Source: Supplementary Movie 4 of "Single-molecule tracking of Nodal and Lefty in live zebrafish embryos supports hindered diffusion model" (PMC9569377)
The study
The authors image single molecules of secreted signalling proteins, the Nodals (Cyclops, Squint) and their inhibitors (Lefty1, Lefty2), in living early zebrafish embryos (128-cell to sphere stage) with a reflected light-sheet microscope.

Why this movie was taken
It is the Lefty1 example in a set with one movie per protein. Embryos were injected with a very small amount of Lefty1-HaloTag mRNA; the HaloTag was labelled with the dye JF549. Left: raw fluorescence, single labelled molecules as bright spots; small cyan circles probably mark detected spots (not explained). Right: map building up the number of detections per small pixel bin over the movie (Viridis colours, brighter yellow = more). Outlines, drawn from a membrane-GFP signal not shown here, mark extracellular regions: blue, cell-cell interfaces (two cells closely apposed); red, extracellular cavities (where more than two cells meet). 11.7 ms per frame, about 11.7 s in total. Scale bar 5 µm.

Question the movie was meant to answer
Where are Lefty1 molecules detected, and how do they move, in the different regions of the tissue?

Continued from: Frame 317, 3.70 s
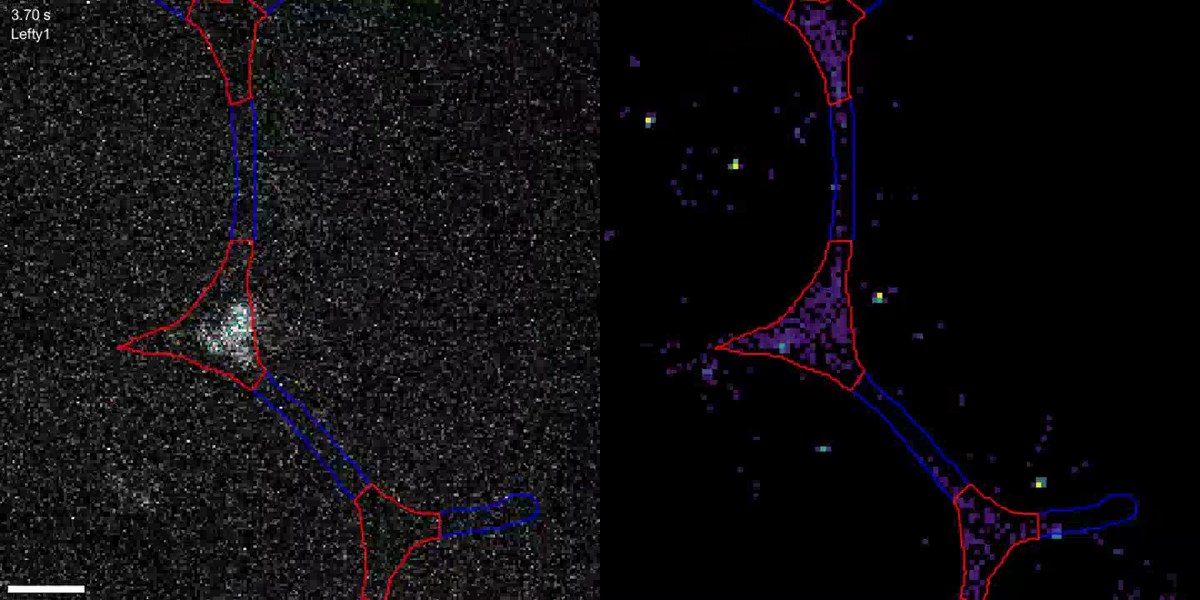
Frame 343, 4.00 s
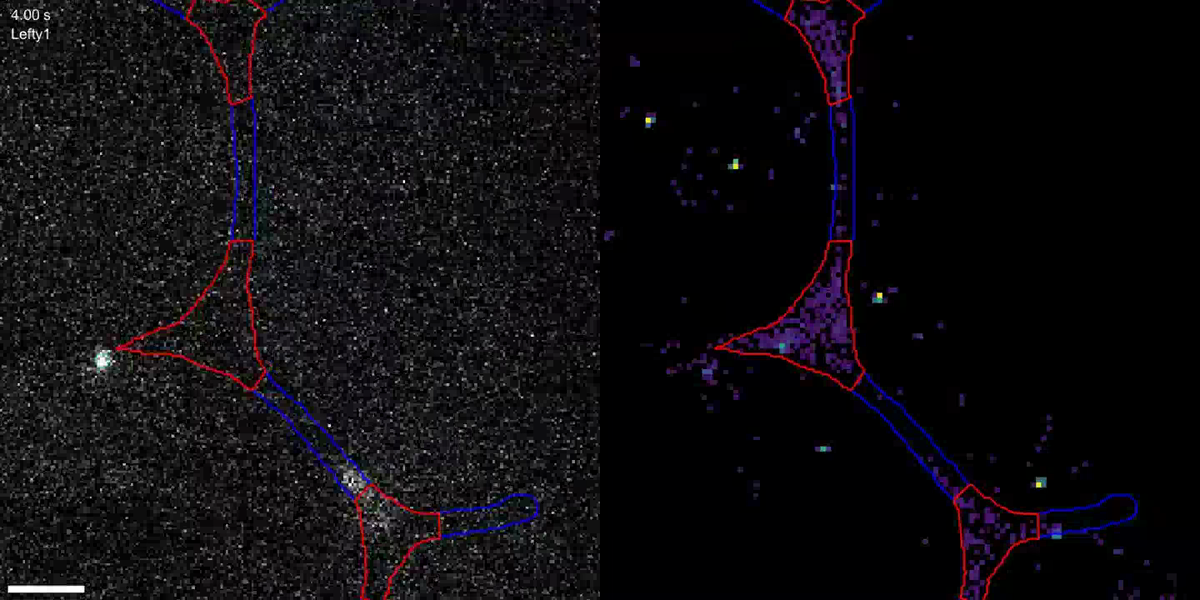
Lefty1 keeps moving through the central cavity as separate objects rather than one mass. The broad glow is almost gone by 3.74 s, and by 3.79 s there is a compact spot mid-cavity and a brighter signal at the wall, so at least two emitters are present, more likely several molecules than one particle. Through 3.81 to 3.91 s two or three patches are visible at once and rearrange by a micrometre or more between exposures: a bright spot near the wall at 3.84 s has no counterpart in place 23 ms later, when signal lies at the neck, mid-cavity and wall instead. The molecules are therefore mobile here, and none is clearly held at the surface.

By 3.95 s the cavity is nearly empty apart from a trace in the pointed arm. At 4.00 s a bright spot sits about 1 µm beyond the tip. A cavity between three cells should continue there into a third interface, not outlined, so the earlier counts outside the tip may be extracellular Lefty1 rather than vesicles. A signal also spans the junction of the lower long interface and lower cavity, consistent with exchange between them, though direction is unresolved.

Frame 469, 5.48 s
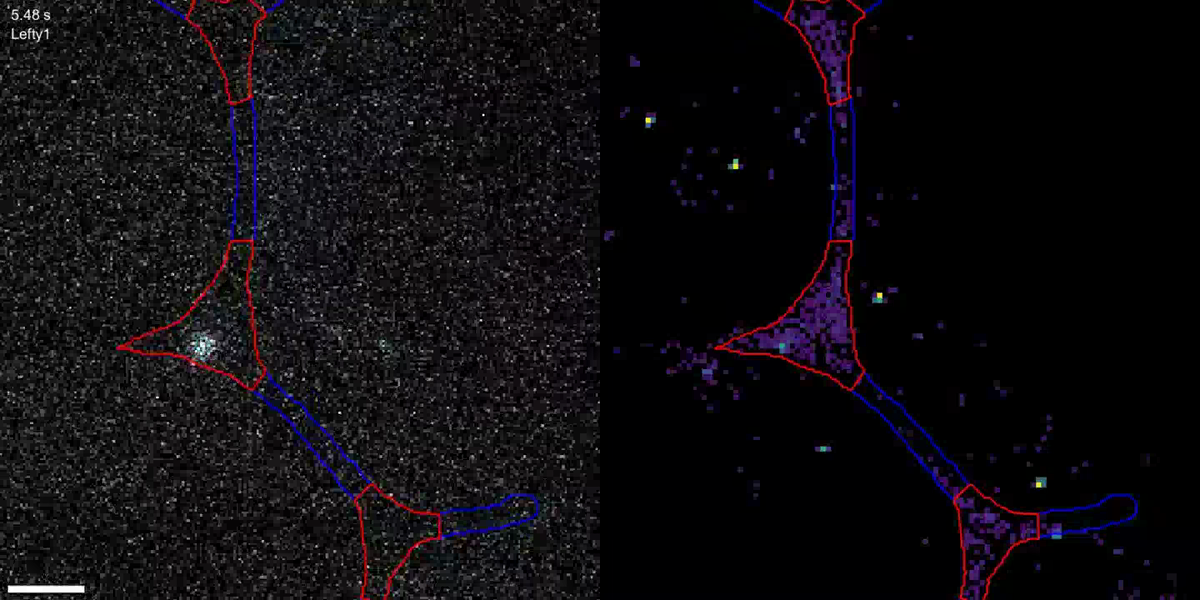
Lefty1 passes repeatedly through the lower half of the upper long interface, and here its movement can be followed from view to view. A spot lies about 2 to 3 µm above the central cavity at 4.24 to 4.31 s. At 4.54 s another sits halfway along the gap, then about 1.3 µm nearer the cavity at 4.56 s and 1.6 µm nearer still at 4.59 s; it pauses there until 4.61 s. If this is one molecule, it diffuses at some tens of µm²/s, close to the cavity value, until it slows near the mouth. A spot is still close to the mouth at 4.68 s and gone by 4.70 s.

By 5.48 s, the lower third of that interface holds a group of low counts over 2 to 3 µm, with only a small excess in a bin beside the mouth. That favours diffusion with at most brief slowing over lasting binding. One or two molecules detected repeatedly could account for the whole group.

The cavities keep exchanging molecules: spots appear at different sites in the lower cavity at 4.26 and 4.98 s, the second at its mouth into the short interface. The central cavity is nearly empty at 4.73 s but holds a bright, broad signal at 5.48 s. No new long-lived site appears.

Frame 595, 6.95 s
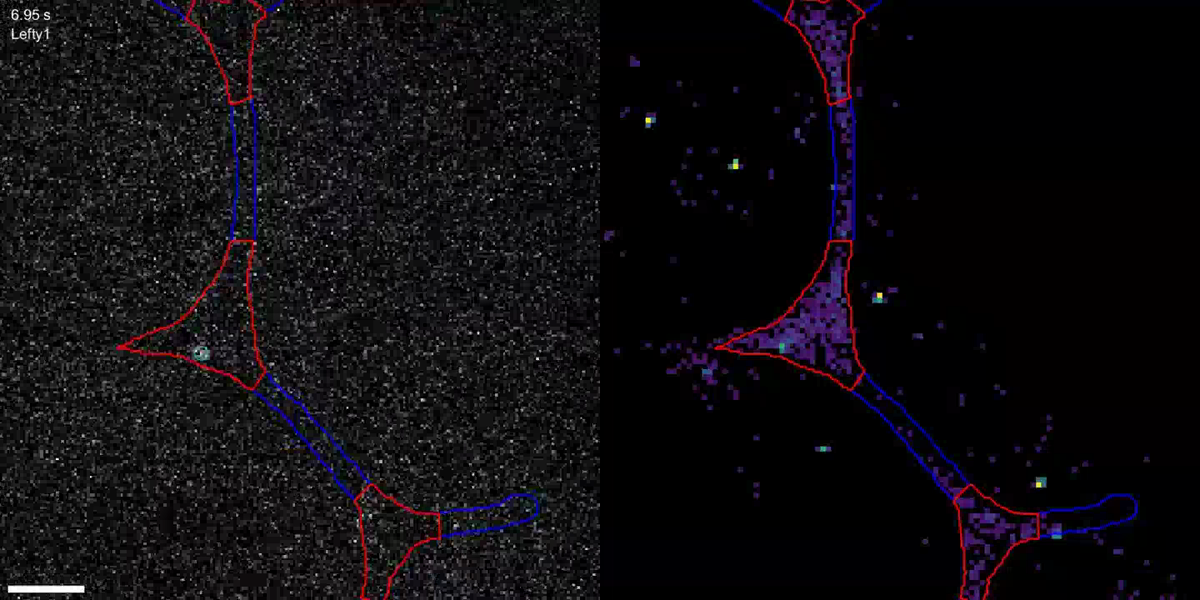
Lefty1 now enters the upper long interface along nearly its whole length, so this gap works as a passage between two cavities. At 5.66 s a bright streak fills a stretch of its upper half in a single exposure, with about twice the light of one of the early held spots; nothing is there 23 ms before or after. At 6.20 to 6.22 s a faint, spread signal lies in the upper part, and at 6.27 to 6.29 s a bright chain occupies the 2 µm below the upper cavity. Blurring and rapid loss argue for fast diffusion, probably of more than one molecule. By 6.95 s low counts run from cavity to cavity, with small excesses only at the early wall site and beside the lower mouth. A complete crossing by one molecule is not shown.

In the central cavity, the signal draws out at 5.71 s into a streak about 3 µm long and is a compact spot again at 5.73 s. If one molecule drew it within a single exposure, diffusion would be tens of µm²/s. Lefty1 is later a diffuse glow, then at 6.69 s a spot in the pointed tip, while another lies at the short interface's border. The compact spot near the wall at 6.95 s is absent 23 ms earlier, so it shows no hold yet.

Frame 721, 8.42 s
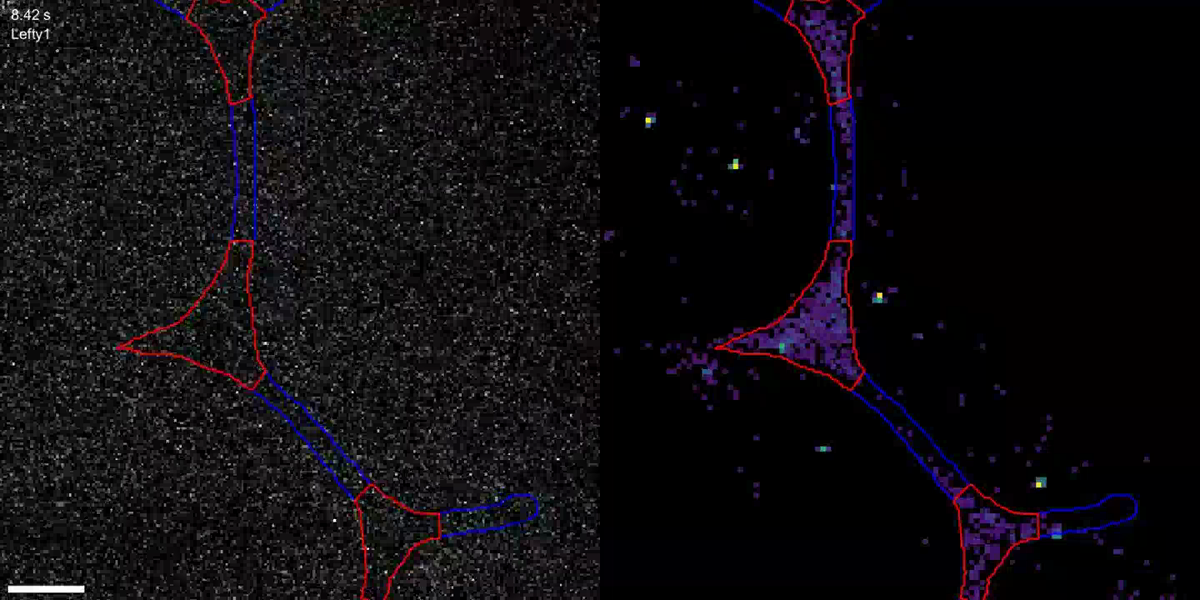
Lefty1 continues to pass through the cavities without building up at any site. The spot near the central cavity's wall at 6.95 s is gone 23 ms later, so it was not held. From 7.02 to 7.25 s that cavity is crowded with patches spread over about 5 µm; at 7.18 s they carry about six times the light of one of the early held spots, the most in this cavity so far. They must include several molecules or a multiply labelled particle, because patches lie apart in a single exposure. By 7.44 s only weak signal remains there.

During this crowding, one spot stays at the cavity's corner, at the mouth of the lower interface, from 7.16 to 7.23 s, shifting only about 0.5 µm while its neighbours rearrange. This suggests slowing or brief surface contact at the mouth. At the top of the upper interface, spots at 7.14 to 7.21 s shift back and forth by up to 2 µm, so Lefty1 is mobile there.

Compact bright spots then appear singly: near the short interface's mouth at 7.44 s, in the upper cavity and central neck at 7.68 s, and in the lower cavity at 8.19 s. The lower interface still gains few counts; it may be tighter, tilted from the light sheet, or undersampled. The empty field at 8.42 s reflects sparse labelling and turnover, and does not show that the tissue has lost Lefty1.

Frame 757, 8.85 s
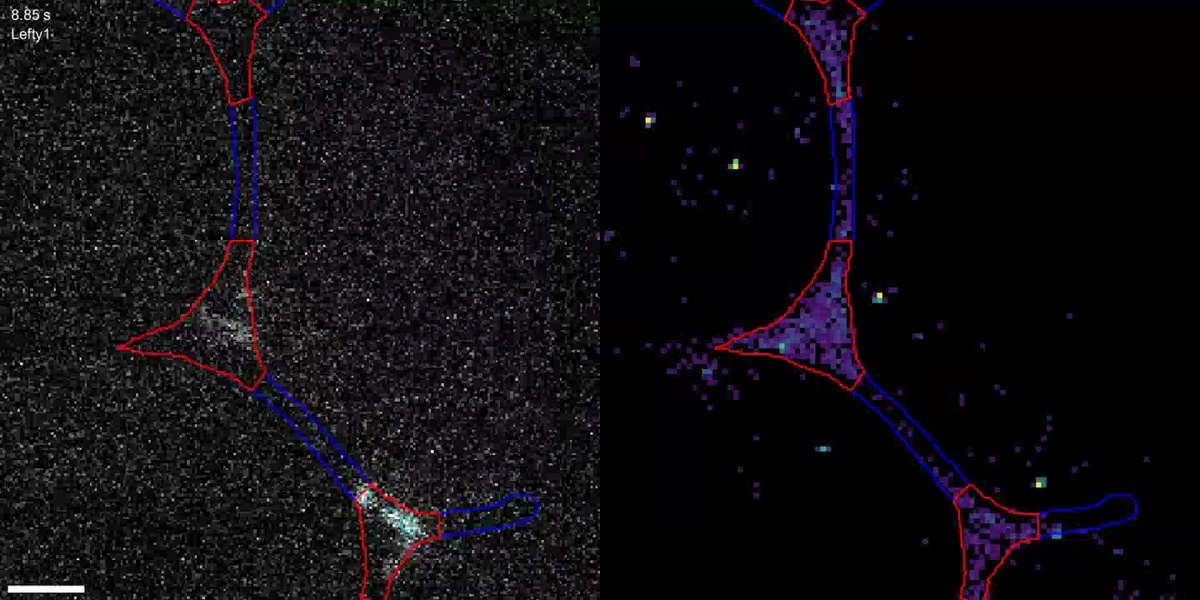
Lefty1 refills the cavities after a very short empty spell, most simply by diffusing into the light sheet from above or below. The field is empty near 8.45 s, but by 8.52 s bright spots are present at the central cavity's wall and low in the lower cavity. By 8.63 s the central cavity holds a compact spot at its upper neck and a separate glow low down, so at least two emitters are probably there; by 8.70 s signal is instead in the pointed arm and at the corner by the lower interface.

At 8.82 s Lefty1 lights the lower interface itself for the first time in strength: a chain of detections covers about 3 µm of the gap nearest the central cavity, with about twice the light of one of the early held spots. The gap is clear in the views 23 ms before and after, so molecules move freely within it and are not bound.

At 8.85 s the lower cavity lights up with two bright patches along its wall, carrying about four times the light of a held spot. The order, central cavity, interface, lower cavity, looks like passage. But the nearer patch lies over 5 µm beyond the chain, farther than one free protein would usually diffuse in 23 ms, so different molecules are likely and a crossing is not shown.

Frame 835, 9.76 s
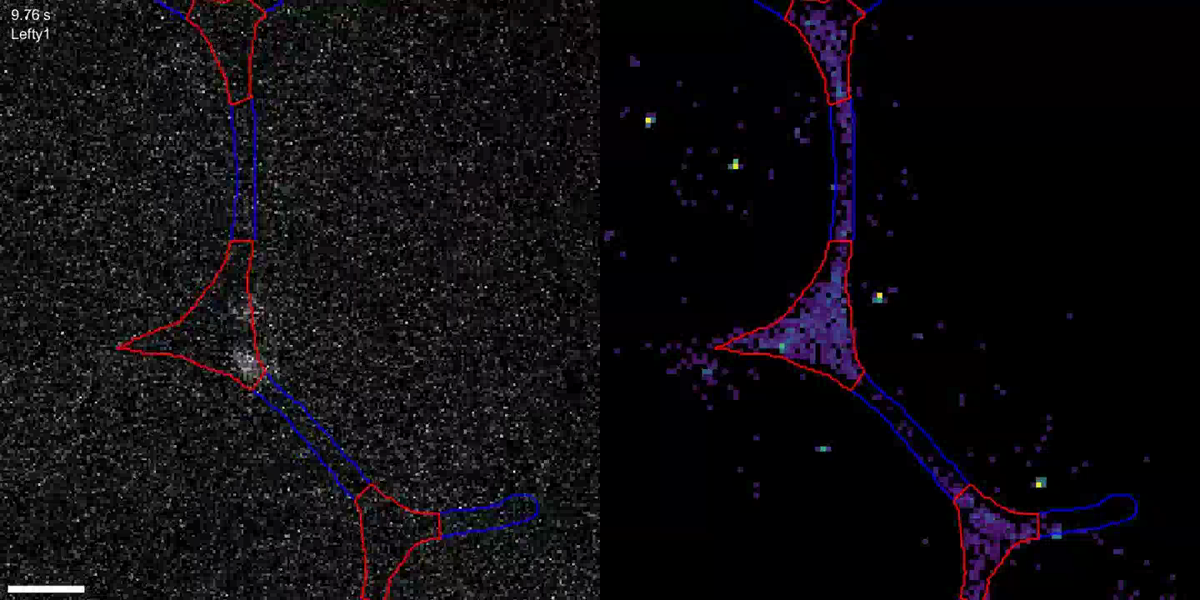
Lefty1 keeps turning over in the cavity fluid, and it dwells repeatedly where the lower cavity opens into the lower long interface. Between 8.87 and 9.06 s a spot is found within about 1 to 2 µm of that mouth in nearly every view, at times just inside the interface, as at 9.01 s. The map gains a cluster of low counts there. Slowing or short surface contact at the mouth would explain this, though several arrivals fit too, and the spot is gone by 9.15 s, when the field is nearly empty.

Lefty1 also enters the upper interface from the central cavity. A spot in the cavity's neck at 9.01 s is followed by one at the boundary at 9.03 s and one about 0.8 µm inside the gap at 9.06 s; a similar sequence runs from 9.20 to 9.24 s. Steps of 1 to 2 µm per 23 ms fit free diffusion, if each is one molecule.

At 9.31 s the central cavity holds three separate patches 1.5 to 2 µm apart, supporting several molecules over one fast mover. Their arrangement has changed by 9.45 s and again by 9.59 s, and at 9.76 s a broad glow sits at the corner beside the lower interface. That glow probably reports Lefty1 moving or out of focus, not binding.

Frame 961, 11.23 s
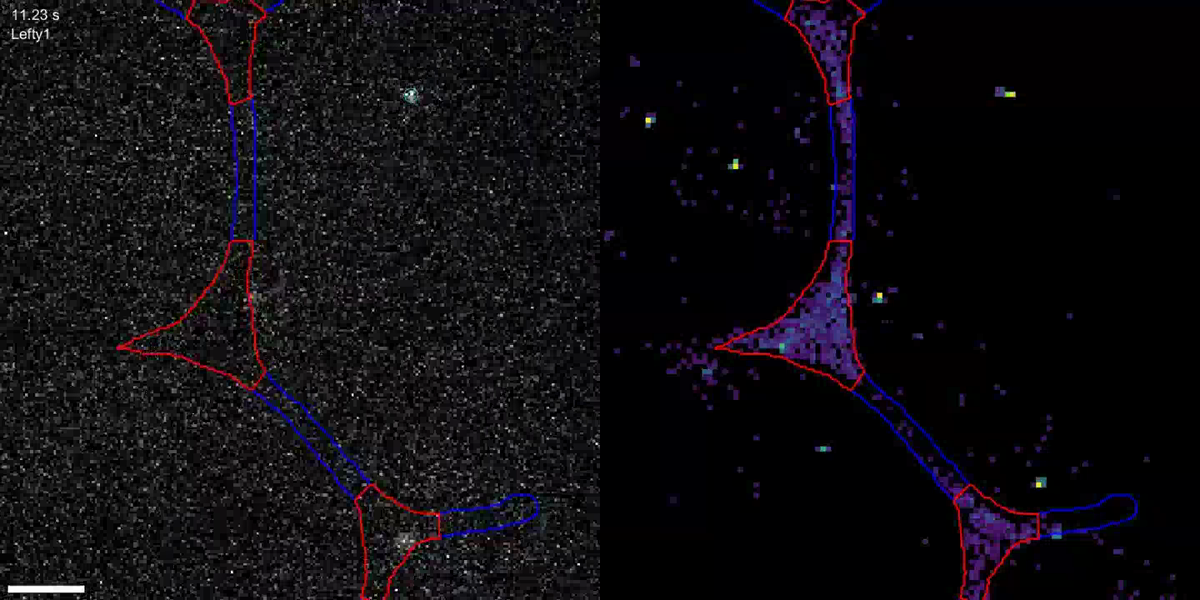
Lefty1 is held again over a cell, the first clear long-lived spot there since the early ones disappeared. It appears at 10.34 s about 10 µm inside the cell flanking the upper interface and is still there at 11.23 s. It drifts about 0.9 µm toward the interface over 0.3 s and partly back, so its counts spread over neighbouring bins, as for a molecule on a vesicle or moving membrane. The held population was therefore not simply used up: fresh labelled protein can arrive or come into focus, although a dye recovering from a dark state is possible. By contrast, a bright object in the cell on the interface's other side (10.76 to 10.90 s) shifts about 1 µm or more per exposure, too fast for a vesicle.

Lefty1 also slows in and around the upper interface. A spot waits at the upper cavity's neck from 10.27 to 10.34 s. Spots then lie progressively farther along the gap between 10.41 and 10.46 s, about 0.5 µm per 23 ms, pause at 10.48 s and are gone by 10.51 s. This fits entry from the upper cavity and diffusion of only a few µm²/s. Another stays near the top of the gap from about 11.09 to 11.19 s.

A dim spot is also seen at the central cavity's right wall in every view from 11.07 s, while bright molecules come and go beside it, which suggests surface binding.

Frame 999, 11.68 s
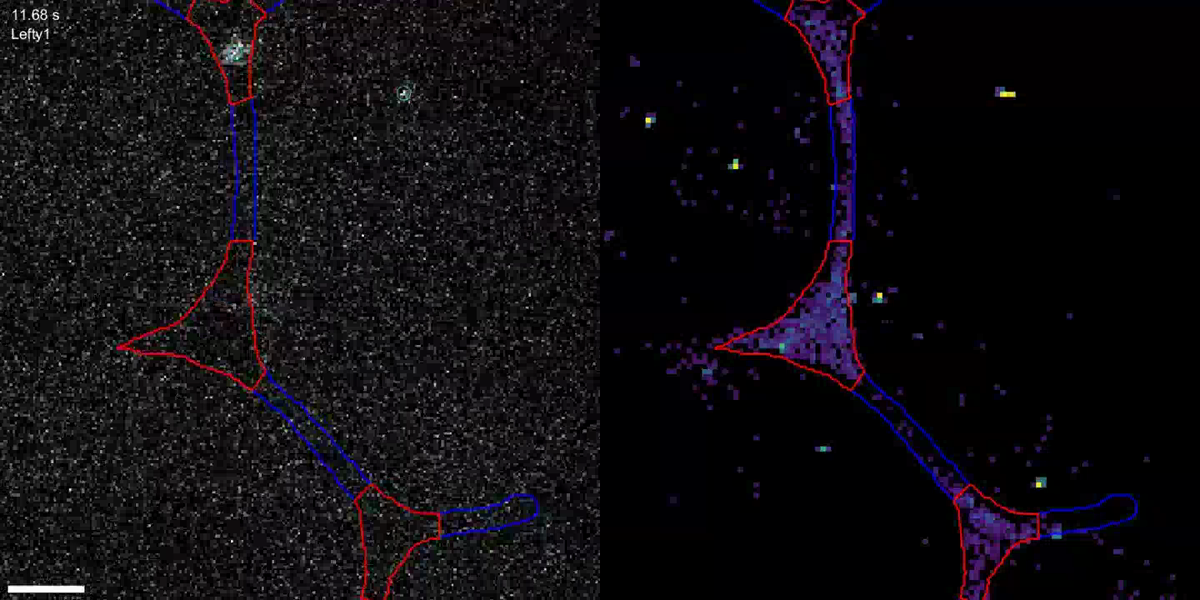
Lefty1 ends the movie in two states: mostly mobile in the cavities, with a few molecules held over cells and at a cavity surface. The spot over the cell flanking the upper interface shifts by less than a micrometre and is still there at 11.68 s, more than 1.3 s after it appeared, which fits a tethered molecule or vesicle shifting slightly in depth.

At the central cavity's right wall, the dim spot persists to the end, about 0.6 s in all, within about 0.3 µm and with brief dimming near 11.51 s, and the map gains a bin there. Binding to the cell surface that lines the cavity is the simplest reading, although a vesicle just inside that cell fits too.

In the lower cavity, a glow becomes a compact spot with a blurred halo by 11.33 s and is gone by 11.47 s. In the upper interface, single spots appear at its top at 11.33 s and its lower part at 11.35 and 11.44 s. The upper cavity holds a bright patch about 2 µm wide at 11.68 s, probably mobile Lefty1.

Over the whole movie, low counts fill the cavities and line the upper interface, with a few brighter bins where a molecule was held: the pointed arm, the wall, and interface mouths. That argues for mostly free diffusion with occasional binding for tenths of a second, which would let an inhibitor spread far, though the map counts detections, not molecules, and its scale saturates at the brightest sites.

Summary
Lefty1, a secreted Nodal inhibitor, occupies a connected extracellular space in which cavities are joined by narrow gaps between paired cells. From the first frames it shows two behaviours. Some molecules over the cells stay nearly in place, probably in vesicles or on membranes; cavity molecules relocate by one to two micrometres between views or blur. By 0.91 s the early held spots have dropped out, some in one step and some in two, as expected if single dyes bleach and some sites carry several. Mobile Lefty1 keeps entering and leaving the light sheet: the central cavity is brightest at 7.18 s, and the whole field is empty at 8.42 s. Molecules enter the upper interface from both cavities (2.48–2.53, 9.01–9.06, 10.34–10.48 s), and several light the lower one at 8.82 s. A minority is held at extracellular surfaces: in the central cavity's arm for 0.3 s (2.46–2.74 s) and at its wall for at least 0.6 s (11.07–11.68 s). Mostly free movement with occasional holds would let an inhibitor spread far, although neither spread nor inhibition is measured here.

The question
Partly answered. Lefty1 is detected mainly in cavities, less in interfaces, and at a few persistent sites over cells. Per area, the upper interface yields roughly half as many detections as the central cavity, the lower one far fewer. In cavities, steps fit diffusion of tens of µm²/s, with the two holds above as exceptions. In the upper interface, movement ranges from similarly fast (4.54–4.59 s) to a few µm²/s (10.41–10.48 s), with pauses of 0.05 to 0.1 s (0.30–0.35, 11.09–11.19 s). Over cells, some molecules barely move (early, and 10.34–11.68 s), but others relocate too fast for vesicles (1.59–1.68, 10.76–10.90 s) and are probably free protein outside the outlined spaces. The movie cannot give bound fractions or reliable diffusion coefficients: identities are uncertain, fast molecules blur, and bleaching removes held ones. The Cyclops and Lefty2 companion maps both show saturated bins inside cavities that this one lacks, so single examples cannot rank the proteins.

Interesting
First, the upper long interface fills with counts while the middle of the lower one stays nearly empty, apart from one burst at 8.82 s. Cell contacts may differ in permeability, but tilt, width or chance could explain this; confidence is low. Volume imaging of the membranes with longer tracking, then loosening adhesion, would test it.

Second, unusually bright, broad signals cross the cavities, with about three to six times the light of one held spot (0.66, 1.31, 3.70, 7.18, 8.85 s). Several molecules together, or extracellular particles carrying Lefty1, could produce them. That several emitters are present is fairly likely; particles are a guess. Stepwise bleaching, two-colour Lefty1 and an extracellular-vesicle marker could separate these, with free HaloTag and dye-only controls.

Third, Lefty1 is held at cavity surfaces for 0.3 s and at least 0.6 s, and over a cell for more than 1.3 s. The holding is clear; what holds it is not. The co-receptors that Lefty binds [PMC340941] are candidates at the cavity surface. Co-receptor loss, a cell-impermeant dye, and secretory and endocytic markers would distinguish surface binding from vesicles.

